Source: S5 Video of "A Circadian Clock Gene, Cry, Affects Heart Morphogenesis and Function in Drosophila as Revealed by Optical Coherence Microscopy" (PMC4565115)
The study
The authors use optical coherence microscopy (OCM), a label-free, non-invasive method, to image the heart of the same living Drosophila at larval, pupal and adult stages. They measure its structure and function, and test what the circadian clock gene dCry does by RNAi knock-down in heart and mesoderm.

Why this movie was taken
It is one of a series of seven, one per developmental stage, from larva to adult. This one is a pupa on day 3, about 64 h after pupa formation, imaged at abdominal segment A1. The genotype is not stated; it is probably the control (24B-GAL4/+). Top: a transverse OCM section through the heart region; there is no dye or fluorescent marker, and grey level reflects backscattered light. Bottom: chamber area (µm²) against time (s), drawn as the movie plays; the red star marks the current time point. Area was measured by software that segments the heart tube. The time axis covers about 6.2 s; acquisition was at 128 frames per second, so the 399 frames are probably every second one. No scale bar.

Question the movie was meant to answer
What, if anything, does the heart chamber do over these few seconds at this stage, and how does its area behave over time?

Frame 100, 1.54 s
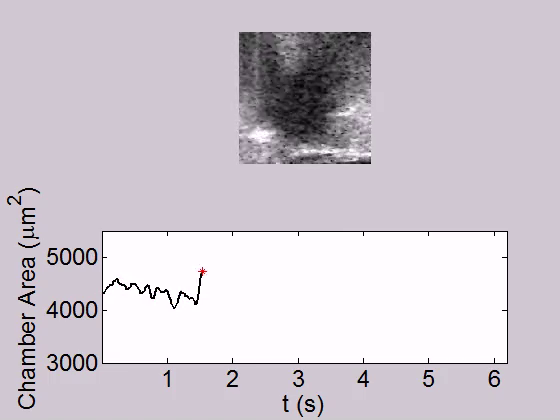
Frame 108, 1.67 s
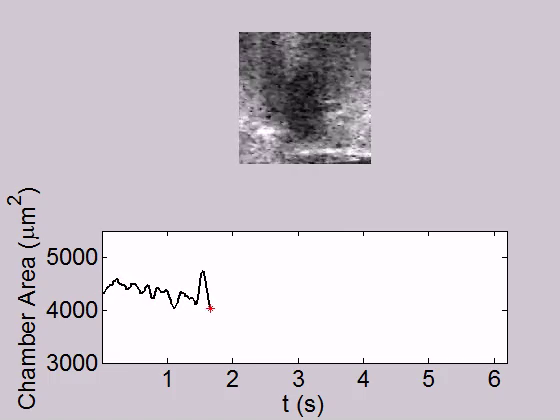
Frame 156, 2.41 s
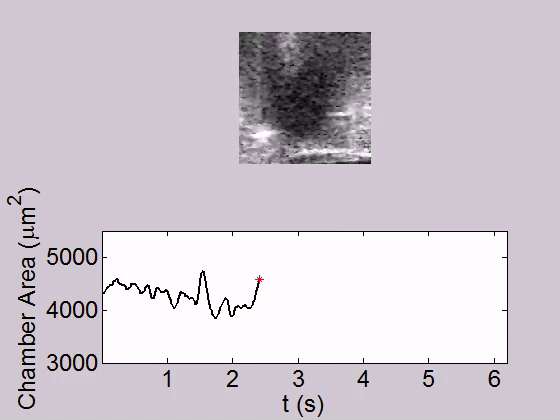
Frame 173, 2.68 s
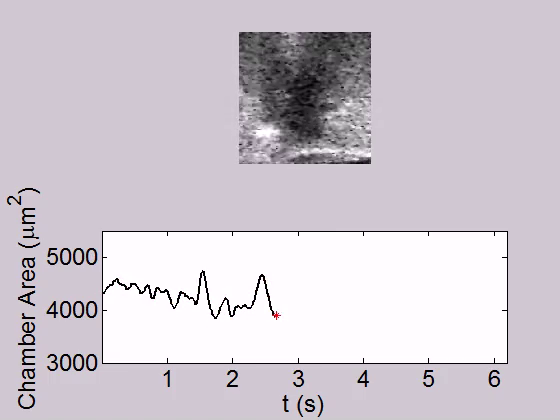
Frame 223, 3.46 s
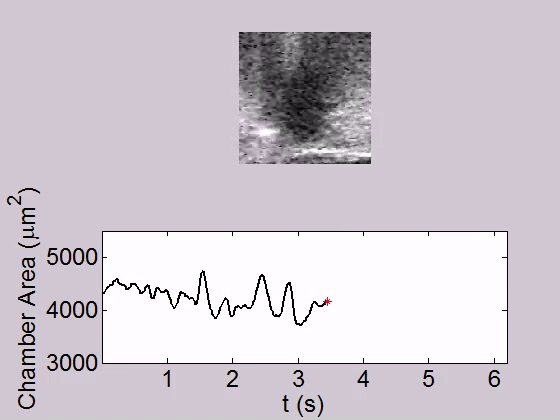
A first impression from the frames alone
The irregular large cycles may be the successful beats of a hidden rhythm near 2.6 per second. In the finished trace the six large crests (about 1.54, 2.45, 2.87, 3.68, 4.34, 5.42 s) have small humps between them near 1.90, 3.25, 4.03, 4.68, 5.03 and 5.84 s. Taken together, most gaps are about 0.32-0.43 s, with one longer gap of about 0.55 s after 1.90 s. The large gaps are then roughly 2, 1, 2, 2 and 3 steps of about 0.39 s. That step lies within the 2.1-2.8 per second range the notes cite for early and late pupae. My inference is that a pacemaker could be firing fairly steadily while A1 responds fully only to some beats, through conduction block, weak excitation-contraction coupling or alternating beat strength. That would change the reading from an irregular pacemaker to an incompletely coupled one. Against it, the notes found no wall movement matching the small humps, the step size varies by about 0.1 s, and choosing humps after the fact favours a fit.

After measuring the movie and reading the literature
No hidden fast rhythm seen in restarting heart
In one fly pupa whose heart is just starting to beat again, all six big beats are real and unevenly spaced, but the six small bumps between them in the area graph show no matching beat-like wall movement as a group, and the gaps do not fit a hidden faster rhythm.

About 64 hours into pupal life the fly heart has recently restarted after its developmental arrest. In this single clip A1 is still at first, then gives six large events at uneven gaps. The first reader suggested that small humps between them mark beats of a steady pacemaker near 2.6 per second that A1 mostly fails to answer. The decisive tests, upstream segments, calcium and long recordings, cannot be run on this material.

All six large events are wall motion. Width measured without segmentation rises 10-15 pixels over about 56, with gaps of 0.90, 0.42, 0.81, 0.64 and 1.11 s, and the spatial pattern repeats (r 0.72).

The humps do not behave as weak beats. At the six listed times the mean change is 0.6% of a beat in width and -2% in a beat-matched filter, neither different from other between-beat moments; the area trace, from which they were picked, gives 19%. Six beat-shaped pulses at one tenth size would stand out in the matched filter (mean z 3.9), though hardly in width (z 1.8). A test that assumes no beat shape is also negative (p 0.55). Against this, two of six humps are slightly wide (z 1.6, 1.5) and the left flank wanders near three, as it does by chance elsewhere. Motion differing from hump to hump therefore stays possible.

The timing fails as well. In steps of 0.39 s the gaps are 2.32, 1.08, 2.08, 1.64 and 2.84, and 85-86% of random gap sets fit as well. The twelve times together are somewhat even (p 0.045), but the humps were chosen by eye. Similar area humps occur before beating and in the arrested heart of S4. Segmentation error is a plausible cause, inferred and not tested.

The rate does not ask for a hidden clock. Controls at 64 h average 59 bpm and are active 18% of the time; this bout runs near 77. In L3 and early pupae the same image approach finds regular beats (S2, S3), so it can see a rhythm. The paper itself describes intermittent, random beating, and pauses or irregularity are reported in early pupae and larvae.

A loosely timed, all-or-none block would escape these tests: power falls from 94% at 0.02 s jitter to 39% at 0.04 s. I give it about 4%. What is left is a caution: features this small in these traces should not be counted as beats without matching wall motion.

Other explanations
(a) Steady pacemaker near 2.6 Hz with failed or partial beats in A1: about 4%. For: one short gap of 0.42 s; S6 has a mean gap of 0.35 s a day later; the uncorrected evenness p 0.045. Against: no group of mini-beats in the matched filter at about 10% of full size or more, and no multiples in the gaps. Test power is limited: a true 0.39 s rhythm would be found in 94% of cases with 0.02 s jitter, 39% with 0.04 s, 13% with 0.06 s.
(b) Some humps are real weak local motion not shaped like a beat, such as passive filling or pushing by neighbouring segments: about 12%. For: slight widening at 3.25 and 5.03 s (2 of 6), left-flank excursions near three humps, and 1 of 6 area humps (1.90 s) above the 95th percentile. Against: even/odd p 0.55, no common pattern, and at 1.90 s width falls (z -1.1). Motion that differs from hump to hump is not excluded.
(c) Large events are whole-body motion: about 2%. Against: flanks move apart, and the pattern repeats in 6 of 6.

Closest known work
Nearest: PMC4565115 (source, opened): same restart, slow rate, intermittent activity. Left over: only a gap list for one clip and a negative test of a hidden step, which is a check on the trace and not a new biological finding.
PMC4989149 (opened, passages): one-hour label-free recordings of pupae within 30 min of formation; pauses are common and intervals vary (control 545.5 +/- 45.4 ms). Same: variable intervals, pauses. Differs: stage; no hidden step in passages read.
PMC3003684 (opened, passages): larval OCT; calls the fly heartbeat irregular and reports pauses in controls, more in a tropomyosin mutant. Differs: larva.
PMC8623483 (opened, passages): review; conduction defects with asynchronous contraction waves in myotonic-dystrophy fly models. Same kind of mechanism as proposed; differs: disease models.
PMC7324573 (opened, passages): optogenetic pacing and arrest; no natural failed-beat rhythm in passages read.
PMC10710430, PMC6447591 (not opened, search openings only): automated heart segmentation.

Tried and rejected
Measured: threshold width, each flank, panel PCA, beat-matched filter, even/odd reproducibility, between-hump similarity, gap-multiple and Rayleigh tests, injection in two measures. Width between beats has no excess at 0.35-0.43 s (0.51 px against 0.73 px before beating), but the samples differ in length, so this is weak. Even/odd reproducibility is high at all between-beat times (median 0.56; 0.13 before beating) because of slow refilling and nearby beats, so raw values near 0.5 mean nothing. A check's area traces included the axis line; hump sizes are from a check. Dropped from my first report: the claim that humps 'come from' the tracing, and the +/-60 ms figures given without a matched null or the left flank. Adding independently found small width peaks to the beats gives gaps of 0.17-0.48 s, CV 0.33, Rayleigh 0.38: no regular step. Frame-to-frame differences show no repeated frames.

